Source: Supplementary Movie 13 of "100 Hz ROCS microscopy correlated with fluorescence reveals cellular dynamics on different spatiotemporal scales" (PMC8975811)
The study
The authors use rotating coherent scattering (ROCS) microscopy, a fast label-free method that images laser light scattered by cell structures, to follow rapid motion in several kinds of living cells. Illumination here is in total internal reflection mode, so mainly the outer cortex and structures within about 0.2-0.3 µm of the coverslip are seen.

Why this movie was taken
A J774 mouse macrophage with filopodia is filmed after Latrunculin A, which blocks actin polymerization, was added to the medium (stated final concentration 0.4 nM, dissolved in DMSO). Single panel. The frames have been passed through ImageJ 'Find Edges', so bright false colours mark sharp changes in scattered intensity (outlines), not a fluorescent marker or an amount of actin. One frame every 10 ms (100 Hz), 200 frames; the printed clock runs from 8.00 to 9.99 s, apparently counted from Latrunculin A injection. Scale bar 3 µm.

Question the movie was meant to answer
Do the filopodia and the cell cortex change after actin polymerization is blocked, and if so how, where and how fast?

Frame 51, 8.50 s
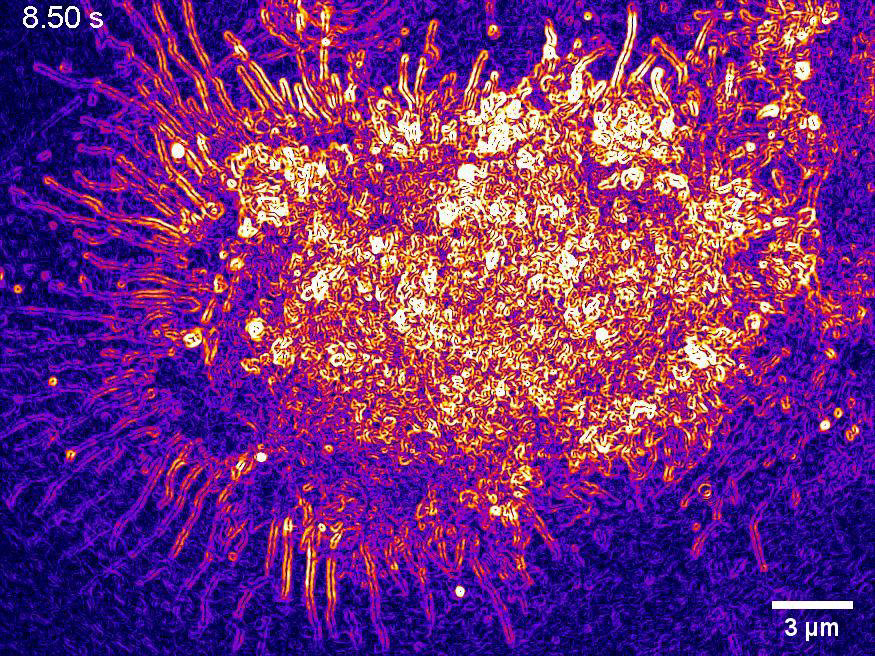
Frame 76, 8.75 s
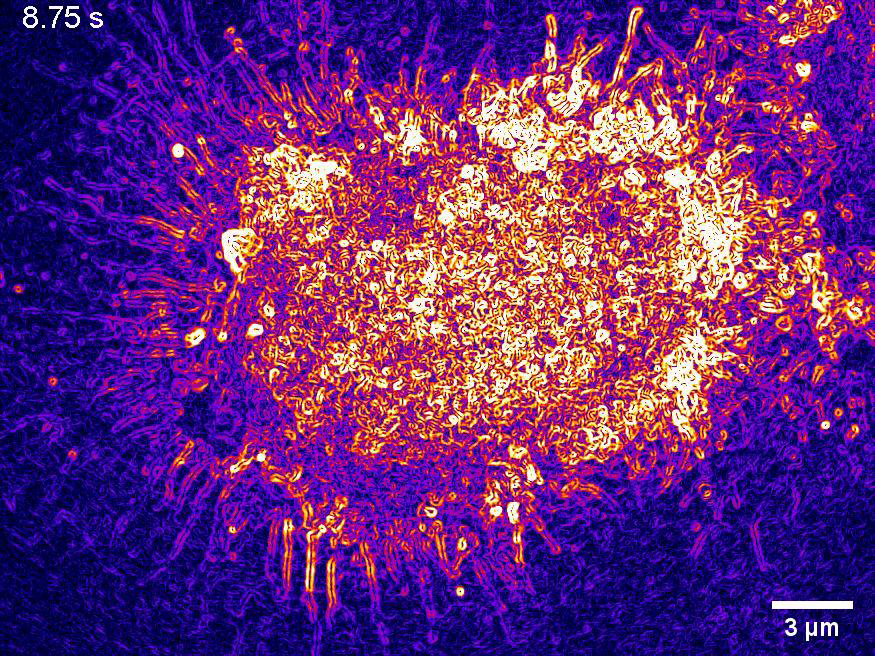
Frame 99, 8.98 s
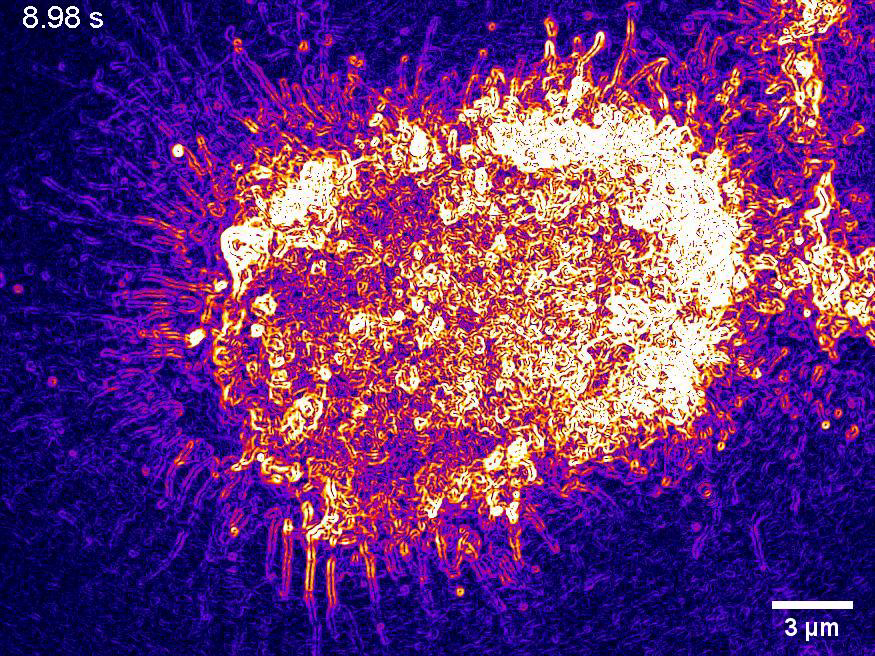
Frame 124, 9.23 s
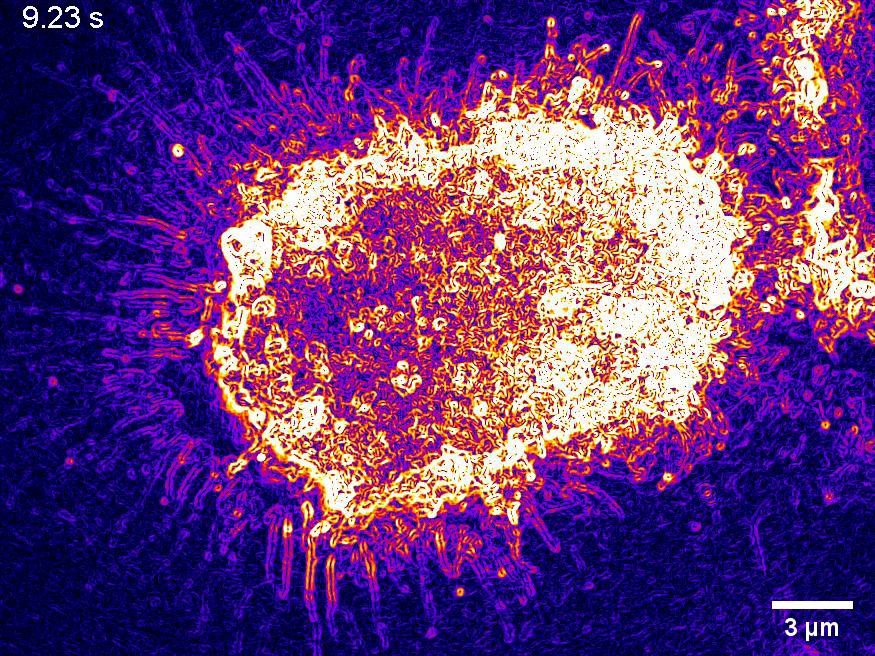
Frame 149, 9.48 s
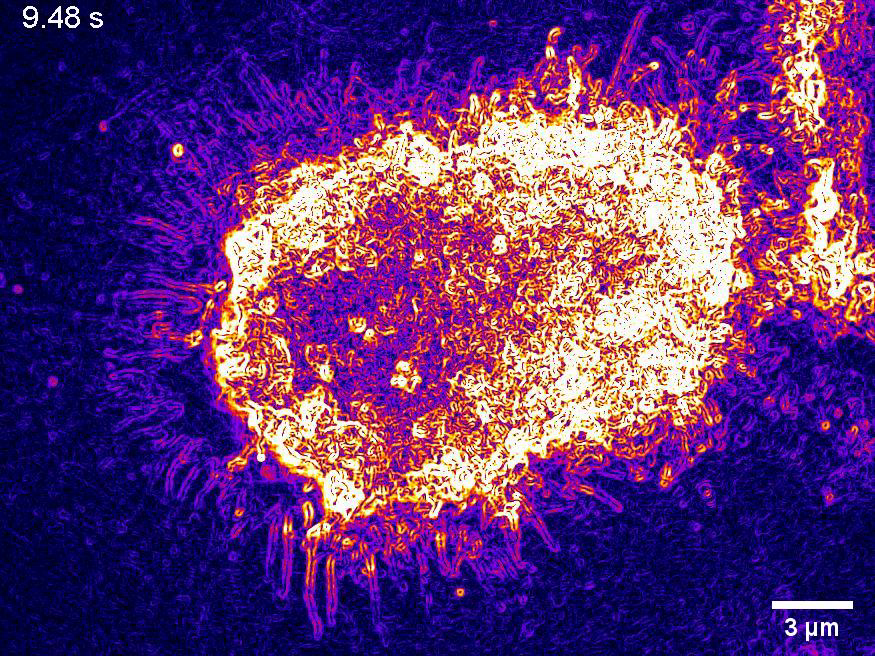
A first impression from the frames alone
A strong-scatter rim assembles around the cell from the neighbour-facing side. Seen: separate patches appear on the neighbour-facing margin (about frames 63-74) and fuse into an arc (86-97). The rim then extends along the upper and lower margins, and a sharp border closes last on the dense-filopodia flank (about 114-131). The outer edge hardly moves. Inference: the membrane and cortex approach the glass, or crowd near it, in an ordered sequence. Possible causes are a tension or pressure change crossing the cell, or a solution front crossing the field. This is too fast for loss of filaments by monomer sequestration alone.

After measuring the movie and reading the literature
Cell rim brightens after a field-wide light change
In one macrophage filmed after a drug was added in solvent, a bright rim spread round the cell in about 0.3 seconds, but the light from the background outside the cell had already collapsed, so arrival of the solvent is a likely but untested cause.

Two limits come first. The cause is untested: no movie shows solvent verifiably reaching a cell, or injection onto bare glass or fixed cells, and the one DMSO-only cell did not respond (0 of 1). And the detailed order rests on one cell.

In that cell the bright rim is real and broadly ordered. Half-rise runs from 8.74-8.84 s on the neighbour-facing right, through 8.90-9.01 s along upper and lower margins, to about 9.1 s on the lower-left filopodia-rich flank. The unfiltered movie shows the same broad order, so the edge filter did not create it. On the right, brightening also spreads inward about 2.3 um in 0.15 s. The order is imperfect: an upper-left patch appears early and the top sector is late in the unfiltered movie.

The first reader missed what comes before. Background light outside the cell falls in 98 of 98 bright tiles between 8.52 and 8.68 s, and in 17 of 17 measurable sectors ahead of that sector's rim. An out-of-focus ring fades and the one static punctum measured loses about 80% of its contrast while staying sharp. Actin loss in a cell should not dim the surrounding field; a change in the medium could. The drug came in DMSO, so an unmixed bolus, acting optically and perhaps osmotically, is my leading explanation at about 50%. Concentrated DMSO disrupts cortical actin within 10 s in HeLa cells.

Several measurements speak against it or are neutral. The DMSO-only cell was flat; its background was flat too, so arrival there is unproven, but that does not turn it into support. Background falls slightly earlier on the left while the rim rises first on the right (sector rho -0.66), so a passing front does not set the order. The band next to the cell dims late and gradually (8.64-9.32 s), as retraction would. The punctum brightens before fading, which I cannot explain. Rim order is predicted by side and by starting brightness, which are confounded.

The other LatA cell (1 of 1) changes across its whole scene in one 40 ms step, then upper sectors peak at 2.32-2.40 s, most lower ones at 2.52-2.56 s and one at 3.16 s: a loose repeat, not a clean closing rim.

The paper shows the rim (Fig. S7) and a matching line-scan (Fig. 3e), read as actin retraction. What remains new is the perimeter order and the earlier background fall. Needed: DMSO-only injection with verified arrival, beads or fixed cells, and membrane-height imaging.

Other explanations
1. LatA-driven cortex retraction (authors), about 20%. For: 0 of 1 DMSO-only cells react; the band near the cell fades progressively. Against: outer background changes first; final dose 0.4 nM; the authors compute depolymerisation at most 27 nm/s against 5 um/s seen.
2. A tension or pressure change crossing the cell without solvent being the trigger, about 15%. For: ordered rim, inward spread, order opposite to background fall. Against: no height or tension data; early upper-left patch; does not explain the field-wide fall.
3. Focus shift or coverslip bending from pipetting, about 10%. For: field-wide fall; blurry second LatA cell. Against: 1 punctum keeps its width; filopodia stay sharp as they dim.
4. Display scaling or background subtraction alone, about 5%. For: background clips to zero. Against: rim and punctum change in opposite directions; the order is in the unfiltered movie.
A lateral solution front directly setting the rim order is contradicted by opposite directions in this one cell.

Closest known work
Nearest: PMC8975811 (source, relevant passages and figures opened). Same cell; the rim is shown in stills and a line-scan. Left as new: the order round the perimeter, the inward spread and the earlier background fall, in one cell.
PMC4395349 (passages opened): HeLa cells fixed 10 s after 5-40% DMSO show disassembled cortical actin or membrane detachment. Same: fast effect of concentrated DMSO on the cortex. Differs: fluorescence of fixed cells, no sub-second order, no scatter rim.
PMC8649806 (passages opened): osmotic shock changes HeLa cell height over seconds; modelling gives position-dependent kinetics below 1 s. Differs: no scatter rim, not DMSO.
PMC4964612 (passages opened): earlier ROCS paper; contrast comes from local refractive-index changes. No DMSO test in the passages.
PMC3404987 (search opening only, not opened): DMSO permeabilises membranes.
Searches returned no ordered perimeter rim after latrunculin or DMSO.

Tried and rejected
Edge filter as source of the order: rejected. Repeated frames: none in Movie 15; small isolated jumps in the edge movie. Defocus: 1 punctum keeps its width. Plume front ordering the rim: opposite directions. Discarded measurements: radial edge tracking, deep left depth bins, Movie 16 debris traces (LatA one contaminated by caption, control region not verified). First lag run crashed, redone. Latrunculin-actin affinity searched, not found, not claimed.

